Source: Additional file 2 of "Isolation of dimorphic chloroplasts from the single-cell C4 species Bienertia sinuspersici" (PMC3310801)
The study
Bienertia sinuspersici is a land plant that runs C4 photosynthesis within single leaf cells, using two chloroplast types in separate parts of the cytoplasm. The authors work on a protocol for separating the two types, starting from chlorenchyma protoplasts (leaf photosynthetic cells with the wall digested away).

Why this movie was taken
It is one of three time-lapse movies testing different sucrose dilutions (0.1, 0.2 and 0.5 M). Here the medium goes from 0.7 M to 0.2 M sucrose, as printed in the frame. Single panel, colour light microscopy, with no stain described; the green is the chloroplasts' own colour. In an intact mature cell, central chloroplasts are packed in a ball, the central cytoplasmic compartment; peripheral chloroplasts lie in a thin layer of cytoplasm at the cell edge; a large vacuole lies between. The printed clock runs from 00:10 to 01:08, read as minutes:seconds and apparently counted from dilution. No scale bar is visible in the frames supplied.

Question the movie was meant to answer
How do the protoplast, its vacuole and its two groups of chloroplasts respond to this drop in sucrose concentration, and when?

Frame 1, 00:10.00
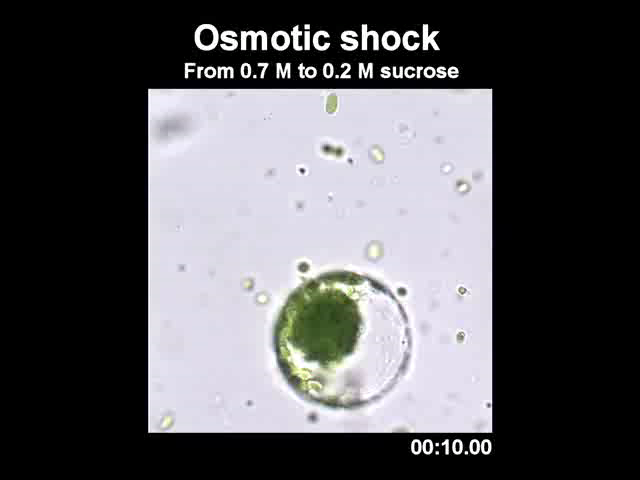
This is a single chlorenchyma protoplast that still holds its complete C4 system ten seconds into the dilution. In *Bienertia*, other work shows that peripheral chloroplasts help regenerate PEP, the acceptor for initial carbon fixation in the outer cytoplasm. The resulting C4 acids move inward and release CO2 in the mitochondria of the central compartment, where Rubisco in the central chloroplasts refixes it. The vacuole separates the two domains, and cytoskeleton-supported cytoplasmic strands cross it.

With the wall digested away, only external sucrose balances the cell's solutes. Dropping it from 0.7 to 0.2 M should drive water in through the plasma membrane and then the tonoplast, testing which membrane yields first and whether the chloroplast groups separate.

So far the plasma membrane appears intact: the cell is round with a smooth, continuous edge. The central chloroplasts remain a dense, cohesive ball, lying off-centre, while peripheral chloroplasts line the cortex mainly on the same side. The clear region opposite is mostly vacuole, bounded by a thin cytoplasmic layer. Without a pre-dilution frame, I can't tell whether swelling has begun or whether the asymmetry is natural. Small greenish bodies outside are probably chloroplasts from cells already broken.

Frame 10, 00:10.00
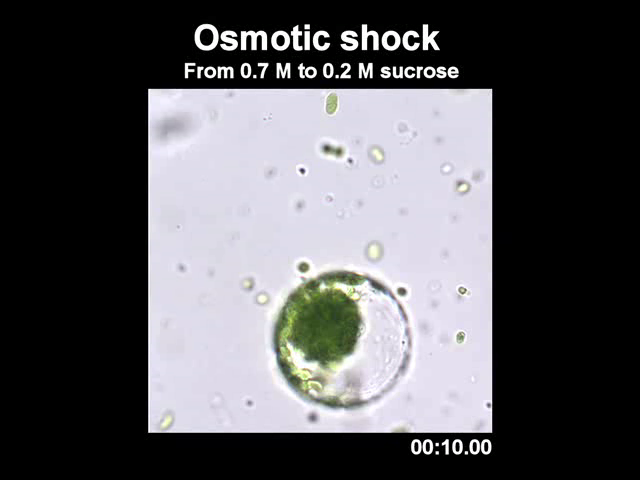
The protoplast has not visibly responded: its diameter, the position of the central chloroplast ball and the arrangement of peripheral chloroplasts are all unchanged. The clock still reads 00:10, so this is probably one held moment. The lack of change therefore can't be taken as resistance to water entry, or as a lag before swelling.

The central chloroplasts look more granular only because the picture has sharpened; the ball has not loosened, and its outline is the same. This moment serves as the baseline for what follows: an unbroken plasma membrane, a clear vacuolar region free of drifting chloroplasts, and two chloroplast groups still held in their own domains. That separation suggests the tonoplast is still intact too, though the membrane itself can't be resolved here.

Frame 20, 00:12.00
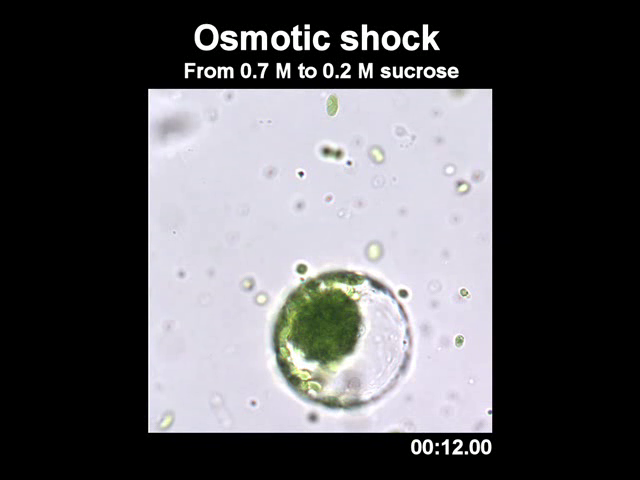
The protoplast is still holding together two seconds on, with no swelling that I can distinguish: its diameter is the same to within about one per cent, and the plasma membrane stays round and continuous. Unlike the earlier held moment, the clock has advanced, so this is a real, though short, lack of response.

A perfect osmometer going fully from 0.7 to 0.2 M would eventually grow about 3.5-fold in volume, or 1.5-fold in diameter. Little of that expansion is occurring in this interval. Water entry may be limited by membrane permeability, or the sucrose next to the cell may not have fallen fully. Nearby free particles shift only slightly, so no strong flow is sweeping past. Some swelling before ten seconds also remains possible.

The central chloroplast ball and the peripheral chloroplasts keep their places, and none has entered the vacuolar space, so neither the tonoplast nor the cytoplasmic scaffold shows signs of failing.

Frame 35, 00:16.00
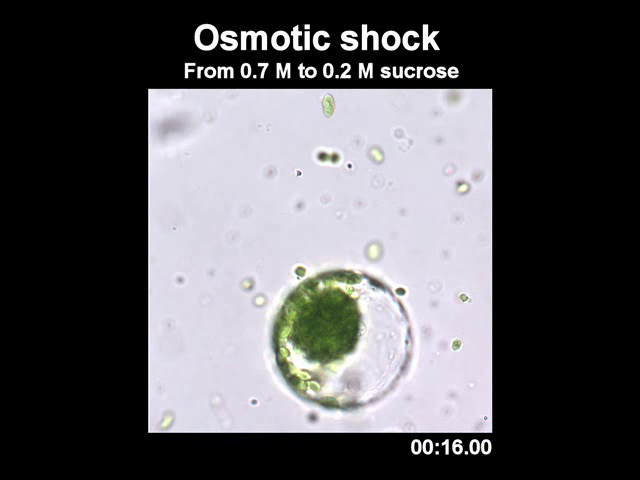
The protoplast may be starting to take up water, but only slowly. Its diameter is perhaps 1-2% greater than four seconds ago, which is close to the limit of what I can measure. If real, that means about 3-6% more volume and 2-4% more surface, still far short of full osmotic adjustment.

That small area change matters because, in other plant protoplasts, the plasma membrane stretches elastically by only a few per cent. Larger expansion needs extra membrane from folds or internal vesicles. Here the edge stays smooth and round, with no bleb or leak, so the membrane is accommodating whatever has entered.

Inside, the central chloroplast ball keeps its size and place, and the peripheral chloroplasts remain along the cortex. Any added water has therefore not visibly disturbed either compartment. Most of it would be expected in the vacuole, but the vacuolar space has not clearly enlarged.

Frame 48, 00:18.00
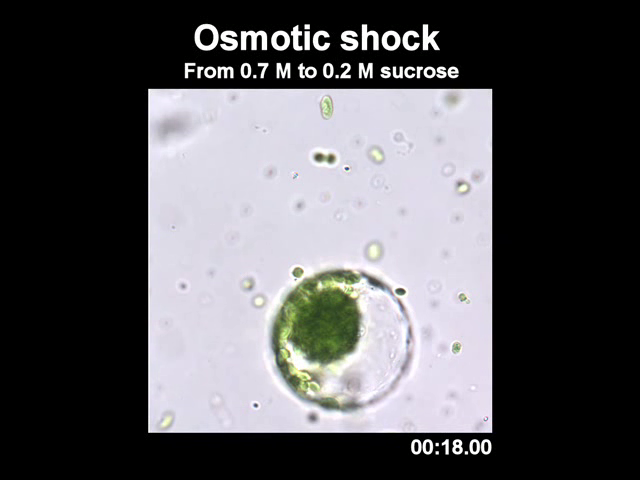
The protoplast is swelling slowly but steadily. Its diameter rises by a bit more than half a per cent in these two seconds, which alone would be too little to trust, but each step since ten seconds has gone the same way. The total is now about 2.4% in diameter, or roughly 7% more volume and 5% more surface, so the slight swelling noted at 16 seconds is a real trend. Water is therefore entering, yet far below the full osmotic adjustment: either inflow is slow or the sucrose at the cell surface is still falling, and this interval can't separate the two.

The plasma membrane remains round and unbroken, although its area has probably gone up by about as much as simple elastic stretch would allow. The central chloroplasts keep their compact ball, the peripheral chloroplasts stay in the cortex, and none drifts into the vacuolar space. Loose particles outside shift slightly while the cell's contents hold their places, which fits organelles still restrained by cytoplasm and probably cytoskeleton, with no sign yet that the tonoplast has failed.

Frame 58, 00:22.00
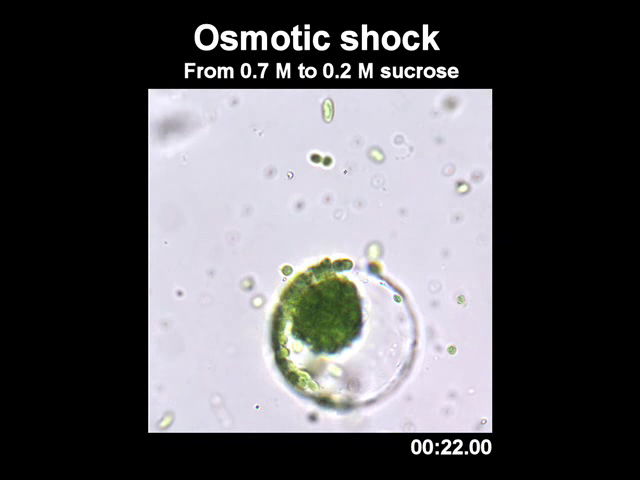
The plasma membrane has almost certainly burst: the protoplast was still closed at 20 seconds, but by 22 seconds its cortex has a gap near the central chloroplast ball, where the chloroplast-rich cortex meets the thin one. The thin side now ends in a dark knob that has sprung outward. On the other side, the smooth dark cell edge stops well short of the gap and a row of peripheral chloroplasts bulges there with no visible cover, so the membrane may already have drawn back beyond the clear gap. Steady swelling had reached only about 3% in diameter at 20 seconds, roughly 9% in volume and 6% in surface, before the membrane tore, well short of full osmotic adjustment.

The central chloroplast ball has shifted toward the opening by roughly 8% of the cell's diameter, probably pushed by pressure released there or pulled by its cytoplasmic connections. It stays the same size and keeps a compact outline, so its own scaffold has survived.

The tonoplast has probably not failed yet. The vacuolar space stays clear, and neither chloroplast group has scattered into it, although a membrane across the gap can't be resolved with confidence.

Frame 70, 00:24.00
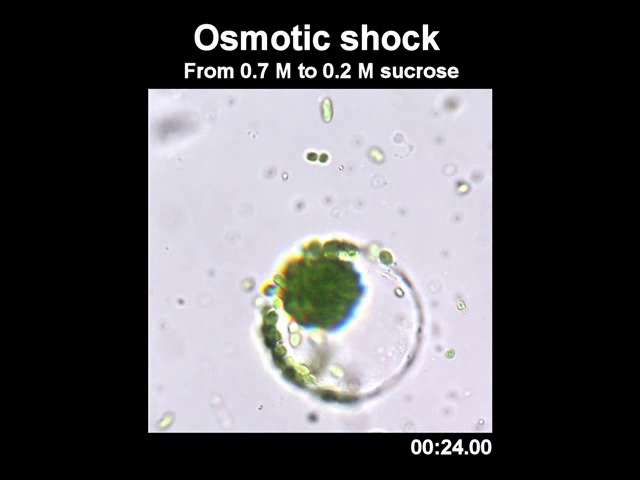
The vacuole is probably swelling now, with the tonoplast still closed behind the failed plasma membrane. The rounded outline around the vacuolar space is about 10% wider than two seconds ago, roughly a third more volume if spherical, whereas the whole cell gained only about 3% in diameter over the ten seconds before rupture. Sealed vacuolar solutes would keep drawing in water, although a torn cell opening or flattening could contribute.

The expansion spreads the peripheral chloroplasts, so the once near-continuous row breaks into separate bodies and short groups. The central ball has moved outward by about a sixth of the earlier cell diameter and now reaches the cell outline, with peripheral chloroplasts parted on either side. Vacuolar pressure is probably pushing it out. It reaches the edge through the stretch of bare chloroplasts rather than at the clear gap itself, which fits an opening that already extends that far.

The ball stays cohesive despite this push, so its internal scaffold probably holds. Its blurred edges may reflect movement or a change of depth rather than loosening. The vacuolar space remains largely clear.

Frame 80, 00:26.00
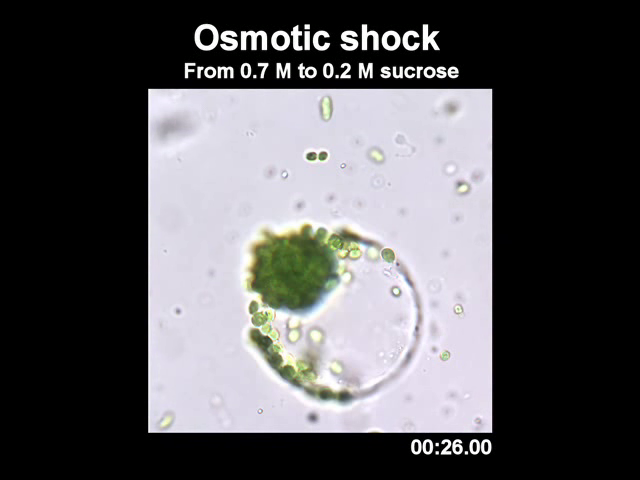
The protoplast is expelling its central compartment through the opening in the ruptured plasma membrane. The central chloroplast ball moved another fifth of a cell diameter outward in two seconds, and more than half of it now lies beyond the old cell outline. The torn cortical ends lie far apart on either side, so the original gap has probably widened, and the lower end has straightened as though released from tension.

The vacuole is probably doing the pushing: clear space has replaced the departing ball, whose vacuole-facing side looks flattened. The opposite cortex has barely moved, so this interval shows mainly extrusion, not further overall swelling.

Near both torn ends, peripheral chloroplasts sit inside the darker cortical edge, perhaps because plasma membrane is peeling away from cytoplasm still attached to the tonoplast. The vacuole therefore probably remains closed; the pale, blurred chloroplasts over it may lie above or below it. The ball is lumpier at its surface but sheds no obvious chloroplasts, so its internal connections outlast the cell boundary.

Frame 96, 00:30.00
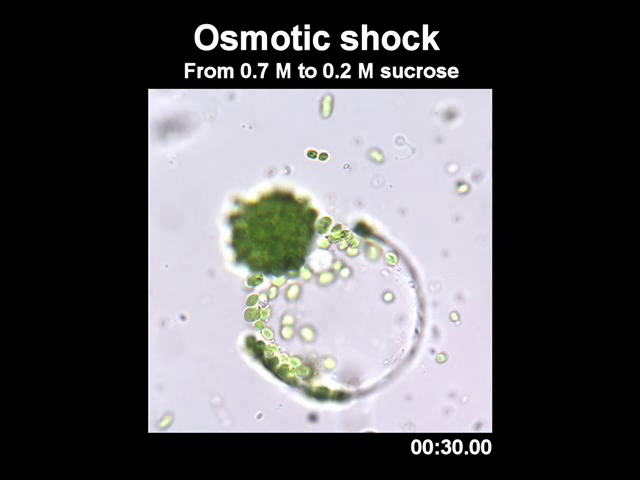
The central compartment has now been pushed almost completely out of the cell, its chloroplast ball resting against the exposed vacuole. It moved about a seventh of a cell diameter in each two-second step, slower than before, so the driving pressure is probably easing. Its flattened side has rounded again, which suggests an elastic, cohesive body relaxing once it clears the opening, though rotation could also contribute. It is also about a sixth wider than just after the rupture, so its chloroplasts may be swelling in the dilute medium or packing less tightly, with blur adding some of the width.

The ball slides past the peripheral chloroplasts beside it instead of dragging them along. They stay strung along the vacuole's rounded edge, probably held by cytoplasm clinging to the tonoplast, so the two chloroplast types are separating as groups. The vacuole keeps its shape without a plasma membrane across the gap, strengthening the case that the tonoplast is intact. A clear, rounded body about a third as wide as the ball is uncovered between ball and vacuole; it may be the nucleus or a membrane vesicle.

The upper torn end has retracted into a dark knob, as if curling, and the gap is roughly an eighth wider. The lower torn layer still carries chloroplasts, so what I described as peeling plasma membrane is probably membrane with attached cytoplasm.

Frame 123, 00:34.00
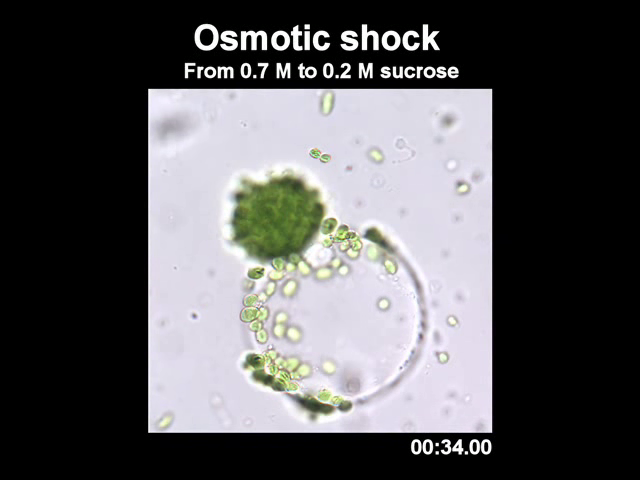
The vacuole is probably still swelling while its push on the central compartment fades. Its far rim moves outward by about 3% of the remnant's width over four seconds and its lower rim by about 5%, although tilting of the torn layer could exaggerate the lower shift. The central chloroplast ball moved only about 5% of a cell diameter per two-second step, a third of its earlier pace, so with the gap so wide the expansion no longer drives it far. It stays against the vacuole as a cohesive unit outside the cell and looks about 4% wider.

Both torn ends draw back, widening the gap by roughly a sixth. The lower layer shortens and bunches, and its row of peripheral chloroplasts splits into two clumps. Stored tension in the membrane and its attached cortical cytoplasm would do this, and so would stretching over the enlarging vacuole.

A faint, smooth edge just outside the exposed peripheral chloroplasts is probably the tonoplast, perhaps with a film of cytoplasm over it; in a companion 0.1 M movie, a similar thin edge bounds the exposed vacuole after rupture. These chloroplasts shift slightly but remain strung along the vacuole, so they are still held there.

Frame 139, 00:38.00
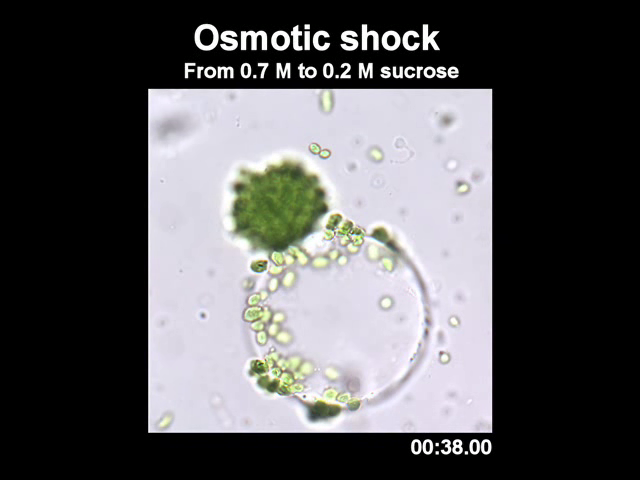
The vacuole is still enlarging as well as bulging through the gap, and it carries the central compartment outward with it. Its far rim advances by about 3% of the remnant's width over four seconds, away from the gap. On the gap side, the peripheral chloroplasts beneath the central chloroplast ball advance by nearly as much as the ball itself, some 8% of a cell diameter. The ball is no longer sliding past its neighbours as it did earlier; it now seems to rest on the vacuole or adhere to it.

The paler chloroplasts overlying the vacuole also shift toward its rim on several sides, as expected if they are held on an expanding tonoplast. Vacuolar solutes are therefore probably still sealed in and drawing water, although flattening or a change of focus could add to the apparent width.

The torn cortex keeps recoiling: its upper end draws back and its lower layer gathers into a denser clump, widening the gap. The ball's margin is more scalloped, perhaps an early loosening or just a focus change, but it sheds no chloroplasts. The clear vacuolar space argues for an intact tonoplast.

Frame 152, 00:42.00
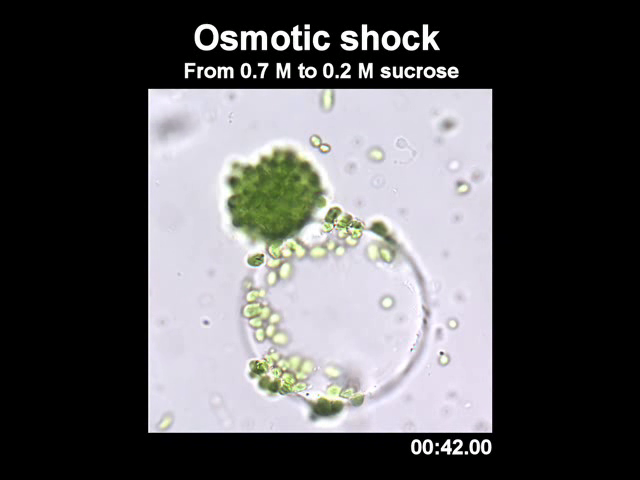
The ruptured protoplast has settled into a slow phase in which its vacuole and extruded central compartment move together. The central chloroplast ball shifts another 5% or so of a cell diameter in four seconds, and the peripheral chloroplasts beneath it move nearly as far, so it still rides on the vacuole. However, the upper torn end, the lower clump and specks along the far cortex shift partway in the same direction, while most loose particles barely do. Part of the movement is therefore probably the whole remnant rolling or sliding, and my last note may have credited too much to vacuolar bulging.

Cortical recoil is also fading: the upper torn end now moves with the neighbouring vacuolar edge, and only the lower clump still slips along the rim.

Individual chloroplasts project more distinctly from the ball, through slight loosening, rotation or focus, but none leaves. The peripheral chloroplasts remain around a clear vacuole, consistent with a closed tonoplast.

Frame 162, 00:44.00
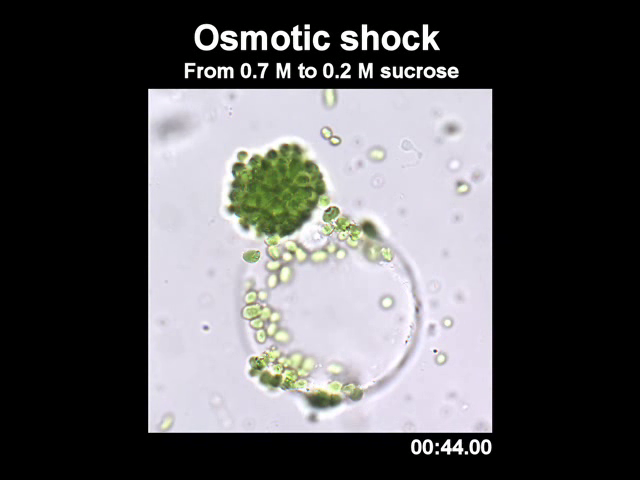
The vacuole has probably stopped swelling and may now be giving ground. The thin cortex on its far side moves inward by about 4% of the remnant's width, while peripheral chloroplasts on the opposite side hold still, so rolling or sliding of the whole remnant doesn't explain it. Nearby loose particles drift inward too, which favours real movement, though refocusing off the widest plane could exaggerate it. A small solute or water leak is possible; so is a change of shape as the torn cortex redistributes tension. Its upper end now shifts toward the gap, reversing its earlier recoil.

The central chloroplast ball edges outward as the peripheral chloroplasts beneath it move slightly back, so they no longer travel together as I described last time. One peripheral chloroplast beside the gap also moves slightly away from the vacuole.

The ball's chloroplasts are individually clearer mainly because focus has changed; none escapes. The clear vacuolar space gives no sign of tonoplast collapse.

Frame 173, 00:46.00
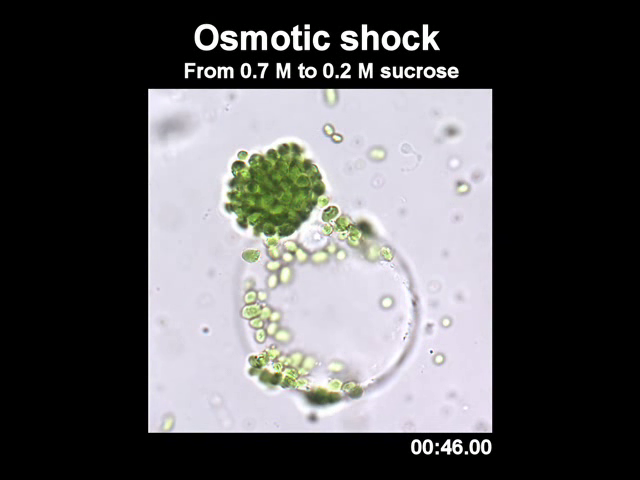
The vacuole is mainly shifting toward the gap, with little net change in size. Its far and lower rims come in by about 1.5% of its width, while the faint smooth edge exposed in the gap moves outward by nearly 1%, so its width falls by only about half a per cent. The narrowing I saw last time has not reversed, but it has slowed sharply. Remaining tension in the torn cortex could be squeezing the vacuole toward the open side; a small leak or a slight roll of the remnant could also contribute. Loose particles beside the far rim drift the same way, as fluid would if it followed the retreating edge.

The torn cortex is still settling. Its upper end slips toward the gap by about 3% of the vacuole's width, and specks along the far rim shift partly the same way, while peripheral chloroplasts next to that end stay put. The plasma membrane remnant is therefore probably sliding over cytoplasm that still holds those chloroplasts against the tonoplast, though tilting of the blurred end could contribute.

The central chloroplast ball has almost stopped, which suggests the push on it is spent. It sheds no chloroplasts, and the clear vacuolar space remains consistent with a closed tonoplast.

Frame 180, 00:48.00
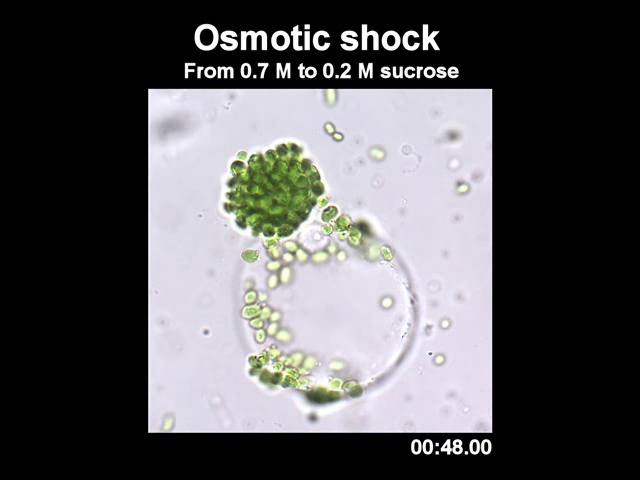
The ruptured protoplast has nearly come to rest: its vacuole shows no measurable change in width, with the far rim coming in by about half a per cent and the exposed edge in the gap going out by about as much. The narrowing seen by 44 seconds has not been made good, so it was probably a real step rather than a brief wobble. A steady size now may mean that water flow across the tonoplast is close to balance, although slow swelling, or swelling offset by a small solute leak, would look the same over two seconds.

The central chloroplast ball shifts by only about 1% of the vacuole's width and loses no chloroplasts, so its internal scaffold still holds without the plasma membrane around it. The clear, round body wedged between the ball and the vacuole now shows a bright centre; it is possibly the nucleus with its nucleolus, or else a membrane vesicle. The torn cortex slips by only about 1% of that width, which suggests its stored tension is largely spent.

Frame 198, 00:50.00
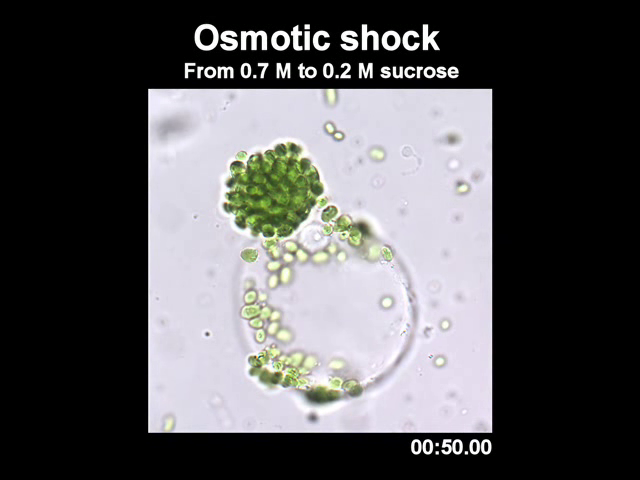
The ruptured protoplast stays nearly at rest, with its vacuole and both chloroplast groups holding their places to within about 1% of the vacuole's width. No net water gain by the vacuole can be measured, and the clear body between it and the central chloroplast ball is also unchanged.

With the plasma membrane open, the chloroplasts probably now face something close to the diluted medium. Isolated chloroplasts are commonly kept in about 0.3 M osmoticum, so 0.2 M should make them swell somewhat. The ball is indeed more than a quarter wider than just after the rupture, but it does not widen in this interval, and no chloroplast visibly bursts or leaves. Any swelling of its members has therefore probably already taken place, or has become too slow to see in two seconds. They look more distinct mainly through a small focus change.

A faint, smooth outline still passes outside the exposed peripheral chloroplasts. If this is the tonoplast, those chloroplasts probably lie above or below the vacuole's widest plane, rather than inside it.

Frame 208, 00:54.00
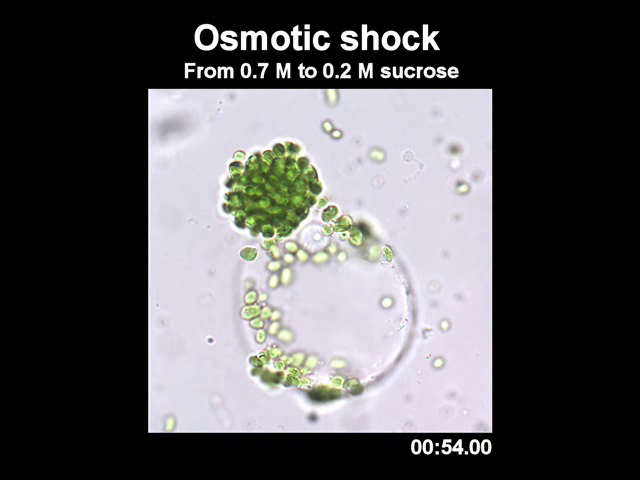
The ruptured protoplast remains mechanically settled, and the vacuole still keeps its size over these four seconds, twice the previous interval. That makes rapid swelling less likely, though a drift below about 1% in width would be missed. The central chloroplast ball shifts or turns by no more than that and sheds nothing, so its cohesion outlasts the loss of the plasma membrane by some 30 seconds.

An isolated pale chloroplast lying over the otherwise clear vacuole stays fixed, while some loose bodies in the medium drift several times the measuring error. It is therefore probably held by cytoplasm on the tonoplast, above or below the focal plane, rather than floating in vacuolar sap.

The lower cortical clump and the lone chloroplast beside the gap move by only about 1% of the vacuole's width. That could be residual settling or gentle flow, and gives no sign of tonoplast failure.

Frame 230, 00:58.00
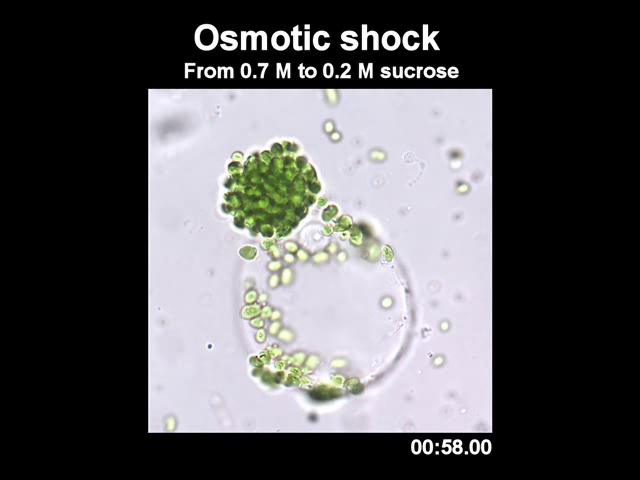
The ruptured protoplast remains almost at rest, and its vacuole has narrowed by only about 1% in about 10 seconds, mostly through a slow inward creep of its far and lower rims. There is no sign of renewed swelling, and any leak must be slow; residual tension in the torn cortex could cause the creep too. The exposed peripheral chloroplasts, the torn cortex's upper end and the clear body beside the vacuole hold their places.

The central chloroplast ball shows only a faint change. Its outer chloroplasts shift by 1-2% of the vacuole's width while those nearest the vacuole barely move, so the ball may be rolling slightly about a sticky contact; a small focus change could contribute. It neither widens nor sheds chloroplasts.

In intact *Bienertia* cells, other work shows that disrupting microtubules breaks up the central compartment. Some of that scaffold therefore probably survives here, perhaps helped by dense cytoplasm between the chloroplasts, about 36 seconds after the plasma membrane opened. Without a cytoskeletal label, I can't tell which of these holds the ball together.

